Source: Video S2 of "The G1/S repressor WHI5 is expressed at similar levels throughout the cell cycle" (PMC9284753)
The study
The author images single WHI5 mRNA molecules in live Saccharomyces cerevisiae and counts them at different cell cycle stages. WHI5 encodes a repressor of the G1/S transition. In the tagged strain, WHI5 mRNA carries 12 PP7 RNA hairpins; a PP7 coat protein fused to two yeGFPs binds them, so one mRNA can carry up to 24 yeGFPs.

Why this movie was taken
It is a control. These are wild-type (BY4741) cells with the coat protein-2x-yeGFP plasmid (ADE3 promoter) but no hairpins on WHI5 mRNA. The grey signal is yeGFP fluorescence plus any autofluorescence. Cells are asynchronous, in log phase, grown for the last 6 h in medium that does not select for the plasmid. Raw scanning Number and Brightness series: repeated confocal raster scans of one 30 × 30 µm field (256 × 256 pixels), optical section under 0.8 µm, 488 nm excitation, 64 µs per pixel (at least about 4 s per scan by calculation; frame interval not stated). Intensity scale as in Video S1.

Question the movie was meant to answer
Without hairpin-tagged mRNA, how is the coat protein fluorescence distributed within and between cells, and does it change over the series?

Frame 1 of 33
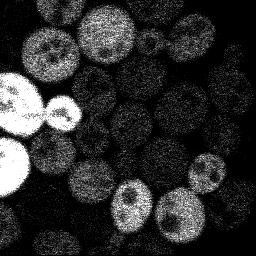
These budding yeast make a PP7 coat protein fused to two yeGFPs, but their WHI5 mRNA has no hairpins for it to bind. In the tagged strain, up to 24 yeGFPs can gather on one transcript and make it stand out as a spot above the freely diffusing pool. This control asks what that pool looks like on its own, and whether it forms spots or changes over repeated scans.

At the start, the coat protein fills the cytoplasm diffusely, with no distinct puncta beyond pixel-scale noise, though saturation could hide spots in the brightest cells. Rounded regions that largely exclude it are probably vacuoles; without a marker, nuclei cannot be identified.

Neighbouring cells differ greatly in coat protein level, from saturated to barely above background. Unequal plasmid copy number is the likely cause, since 6 h without selection lets cells lose the plasmid; the faintest may show only autofluorescence, and cells cut off-centre could also look dimmer.

A large cell and its apparent bud, joined at a narrow neck, are both saturated, consistent with a shared cytoplasm. A fainter streak runs through the mother to the neck, in line with a dim compartment in the bud, possibly a vacuole being passed to the daughter. One frame cannot show movement.

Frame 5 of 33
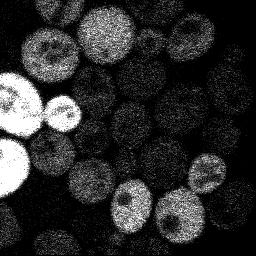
The coat protein pool stays diffuse while the organelles it flows around keep moving. Over at least about 17 s no punctum lasts in the unsaturated cells, as expected when WHI5 mRNA offers no binding sites. One compact bright patch does appear for a single scan in the small cell beside the bright lower pair, between its two dark lobes. It is probably cytoplasm briefly squeezed between vacuoles, though one scan cannot exclude a passing cluster of coat protein. The contrast between bright and dim neighbours holds, since these cells share no cytoplasm and plasmid-driven expression changes far more slowly than this.

The excluded compartments, probably vacuoles, rearrange. That small cell starts with two separate dark lobes and now has an elongated dim band. In a large upper cell the dark pocket becomes smaller and shallower but is still present, probably because the vacuole is sliding out of the thin section.

In the saturated budded pair, the streak holds beside the neck while its inner end fades. For a scan or two, a faint dim line also continues from the neck to the bud's compartment, which then splits more clearly in two. A vacuolar segregation structure fits, but an elongated, coat-protein-poor nucleus crossing the neck could look similar, and transfer into the bud is not shown.

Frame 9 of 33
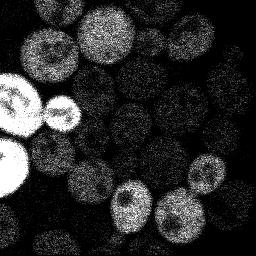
With no hairpins to bind, the coat protein remains a freely mixing pool, and no punctum forms or persists in the unsaturated cells over at least another 17 s or so. Proteins of this size typically diffuse across a yeast cell within about a second, so the slower changes here come from the compartments that exclude it.

In the bud of the saturated pair, the dim compartment remains an elongated band with a separate small spot. The band lines up more closely with the neck, while the mother's streak becomes hard to trace. The mother's own dim region now looks like curved lobes around brighter cytoplasm. A lobed vacuole shifting through the thin section would explain this, though saturation hides shallow differences and a nucleus remains possible. Passage through the neck is still not shown.

Vacuole-like lobes also rearrange in the small cell beside the lower bright pair. Cell-to-cell brightness ranking is essentially unchanged, so no cell shows new expression, but the cytoplasm of most unsaturated cells is already about 6% dimmer than at the start. A loss shared by so many cells is most likely yeGFP photobleaching under repeated scans.

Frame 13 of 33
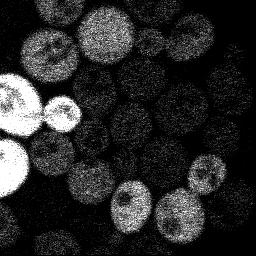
The budded, saturated pair again gives evidence for an organelle spanning the neck. The mother's streak, hard to trace before, returns and for a time runs without an obvious gap through the neck into the bud's dim compartment, then fades partly on the bud side. Meanwhile the bud's band and separate spot come together into a hooked shape. A vacuolar segregation structure fits: in budding yeast, tubules and vesicles from the mother's vacuole are carried along actin by the myosin Myo2 [PMC10887072] and can fuse in the bud. This bud is already about 4.3 µm across, however, and vacuoles normally begin to enter small buds while nuclei enter large ones [PMC8627559]. A strand here would therefore be a late one, and a stretched nucleus or a mitochondrial tubule remains possible. Neither net transfer nor fusion is shown, since a bent compartment tilting into the thin section would look similar.

The broad dim area in the unsaturated cell above the mother resolves into a small round pocket and a band, probably vacuole lobes shifting, while the oval cell's round vacuole-like compartment stays put.

The coat protein still forms no lasting punctum. Its differences between cells hold on top of the slow shared dimming, now about 9% since the start.

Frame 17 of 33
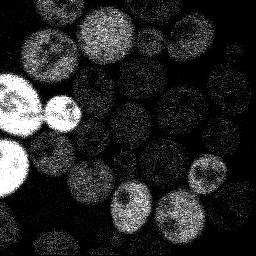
In the budded pair, the dim compartment on the far side of the bud keeps changing shape within a few scans. Its hooked form becomes a curved chain, then separate beads along the side away from the neck, and finally one compact rounded pocket with a fainter trail below it. Small vacuole lobes or vesicles moving in and out of the thin section would look like this, so true fusion or fission cannot be claimed.

The mother's streak now stays visible to the neck, and its inner part has deepened again. A faint continuation in the bud ends short of the far pocket, so a structure probably spans the neck but may be separate from the bud's compartment. A vacuole strand still fits, as does a thin stretched nucleus, and net transfer is still not shown.

In the unsaturated cell above, vacuole-like lobes regroup into a diagonal band. The coat protein stays diffuse, with no lasting punctum in the unsaturated cells. Their cytoplasm continues its slow, shared decline, about 11% since the start, with no cell gaining signal.

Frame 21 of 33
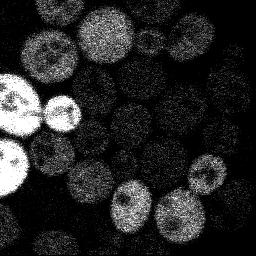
In the bud of the saturated pair, the coat-protein-poor compartment spreads back toward the neck. The compact far pocket first lengthens into a band along the bud's far side. A second pocket then appears nearer the centre, and by the end a strand crosses the bud to meet the far band. The mother's streak persists to the neck throughout and reaches its strongest contrast yet, roughly in line with this strand. That weakens my earlier suggestion that the far pocket is separate from whatever spans the neck, although a short gap remains just inside the bud. A branched vacuole strand tilting into the thin section fits best, and this much reshaping within scans makes a nucleus alone less likely. Net transfer is still not shown.

In the unsaturated cell above, the diagonal band breaks into several rounded pockets, probably vacuole lobes. In the small cell beside the lower bright pair, the shifting lobes instead gather into one central dim compartment ringed by coat protein. A small pocket also enters view in the saturated cell below the mother.

The coat protein still forms no lasting punctum in unsaturated cells, whose cytoplasm has now dimmed by about 15% in all. The cells keep their rough ranking, as expected if bleaching rather than expression is changing.

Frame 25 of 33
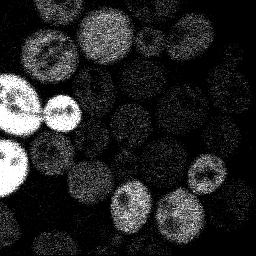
The mother of the saturated pair now gives its clearest sign that the strand at the neck belongs to her vacuole-like compartment. Her irregular dim region resolves into two rounded lobes around brighter cytoplasm, and by the end a thin streak runs from the lower lobe almost unbroken to the neck; earlier in this interval it was visible mainly near the neck. This favours a vacuolar segregation structure drawn out toward the bud, although separate organelles lining up in one section could look the same.

In the bud, the strand and far band separate into two patches, blur, then rejoin as one short band with a darker far end. It points toward the neck but stops just short, so continuity between the cells and net transfer remain unproven.

In the unsaturated cell above, vacuole-like pockets briefly surround a patch of cytoplasm, then merge in appearance into a diagonal band.

The coat protein still forms no lasting punctum in unsaturated cells. Bleaching continues slowly and across the field, with their cytoplasm about 17% dimmer than at the start.

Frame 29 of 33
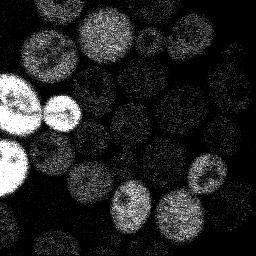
The budded pair now gives the best evidence so far for one coat-protein-poor structure reaching from mother to bud. The mother's streak leads from her lower vacuole-like lobe to the neck throughout. In the bud, two patches give way to a faint line, broaden again, then become a thin strand from just inside the neck to a curved pocket on the far side. The earlier gap inside the bud has thus largely closed in this section. A vacuole strand drawn into the bud fits well, but the neck itself is dim, so continuity there is unresolved, a stretched nucleus is not excluded, and net transfer is not shown.

In the unsaturated cell above the mother, the diagonal band breaks into pockets and then blurs into a broad dim area. The larger lower cell's pocket, which has been growing shallower since the first ten scans, is now barely distinguishable. The vacuole probably left the section slowly, helped by a small drift of the focal plane, since some larger cells have also shrunk slightly in outline.

The coat protein still forms no lasting punctum in unsaturated cells, and its slow loss to bleaching reaches about 18% of their cytoplasmic signal.

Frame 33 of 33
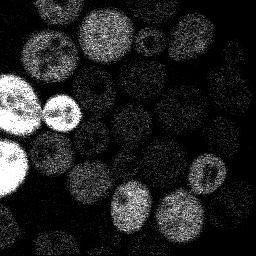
The bud's coat-protein-poor compartment breaks up and regroups once more, so the strand in the last note was a passing configuration. It splits into a central band and a far patch, becomes one diagonal band rising from inside the neck to the far side, then separates again, ending as a patch near the neck plus a lobed far pocket. In the mother, the streak stays clear at first, then spreads into broad, lobed dimness that is hard to trace to the neck. Such rapid remodelling fits vacuole lobes and vesicles moving through the thin section better than a nucleus alone, but inheritance by the bud remains unproven.

Two small unsaturated cells keep a central dim compartment ringed by coat protein, probably a vacuole. One has shown such a centre on and off since the start; in the other it formed earlier, from separate lobes.

Over at least about 2 min in all, the coat protein forms no lasting punctum in unsaturated cells. Large cell-to-cell differences remain, but the cytoplasm of most unsaturated cells has lost about a fifth of its signal, and fewer pixels saturate in the brightest cells. The hairpin-tagged cells filmed the same way lose a similar share, so this is probably yeGFP bleaching. Without hairpins, the organelles shape a diffuse pool; saturation leaves the brightest cells less certain.

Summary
These yeast make a fluorescent coat protein whose RNA target is absent, so it spreads through the cytoplasm and is shaped mainly by the organelles that exclude it. At the start, neighbouring cells range from saturated to barely above background, probably because plasmid copy number differs and some cells lost the plasmid without selection. Only the very faintest cells are near the autofluorescence level of untransformed yeast in the companion control; most dim cells lie well above it. The bright-to-dim differences hold through all 33 scans, at least about 2 min, while the cytoplasm of most unsaturated cells dims slowly by about a fifth, probably from photobleaching.

The excluded compartments, probably vacuoles, change within a few scans. In the saturated mother and bud, a thin streak leading to the neck is present at the start, becomes hard to trace by about 35 s, returns within the next few scans, and appears joined to the mother's vacuole-like lobe by about 100 s. The bud's compartment shifts between beads, bands and patches, briefly forming a strand near 115 s before breaking up. In one small cell, scattered lobes gather into a single ringed compartment by about 80 s. Pockets in two larger cells fade gradually. All times are minimum estimates. Organelles moving through the thin section, with a little focal drift, explain these changes; transfer into the bud is not shown.

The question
Without hairpin-tagged mRNA, the coat protein is diffuse in the cytoplasm, low in vacuole-like compartments, and very unequal between cells. No punctum lasts in any unsaturated cell. One compact bright patch appears for a single scan (frame 3), between two vacuole-like lobes. The companion movie of hairpin-tagged cells, judged by the same criterion, shows bright compact spots several times more often. Over the series the local pattern changes as excluded compartments rearrange (frames 1, 9, 17, 25 and 33), and cytoplasmic signal falls by roughly 12 to 29% in most unsaturated cells, with a similar loss in the tagged cells.

The movie answers clearly for distribution in moderately bright cells and for differences between cells, but only partly overall. Saturation could hide spots in the brightest cells, where bleaching shows only as fewer saturated pixels. In the dimmest cells a spot twice as bright as its surroundings would often be lost in noise, and one section cannot survey whole cells. Spots moving faster than a scan, and small oligomers, need the Number and Brightness calculation.

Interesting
First, a coat-protein-poor strand leads from mother to neck, and for a time continues in the bud (frames 25 to 29). It could be a vacuolar segregation structure. I am only moderately confident: the bud is already about 4.3 µm across, whereas vacuoles usually begin entering small buds and nuclei enter large ones [PMC8627559], so a stretched nucleus or a mitochondrial tubule remains possible. A vacuole membrane dye such as FM4-64 with nuclear and mitochondrial markers, imaged in z-stacks, would decide, and a Myo2 or Vac17 mutant would test transport.

Second, vacuole-like compartments behave differently between cells: the oval lower cell keeps one round pocket, which only becomes shallower late, while the unsaturated cell above the mother remodels repeatedly. Cell cycle stage or osmotic state could explain this. I am confident of the difference, not the cause; a vacuole marker with a bud-neck marker could test it.

Third, moving compartments and steady bleaching should both add intensity variance unrelated to coat protein oligomers, possibly biasing apparent brightness. The decline is measured; its effect on brightness is likely but untested here. Detrending the series, masking vacuoles, and comparing moving with stable cytoplasm would test it.

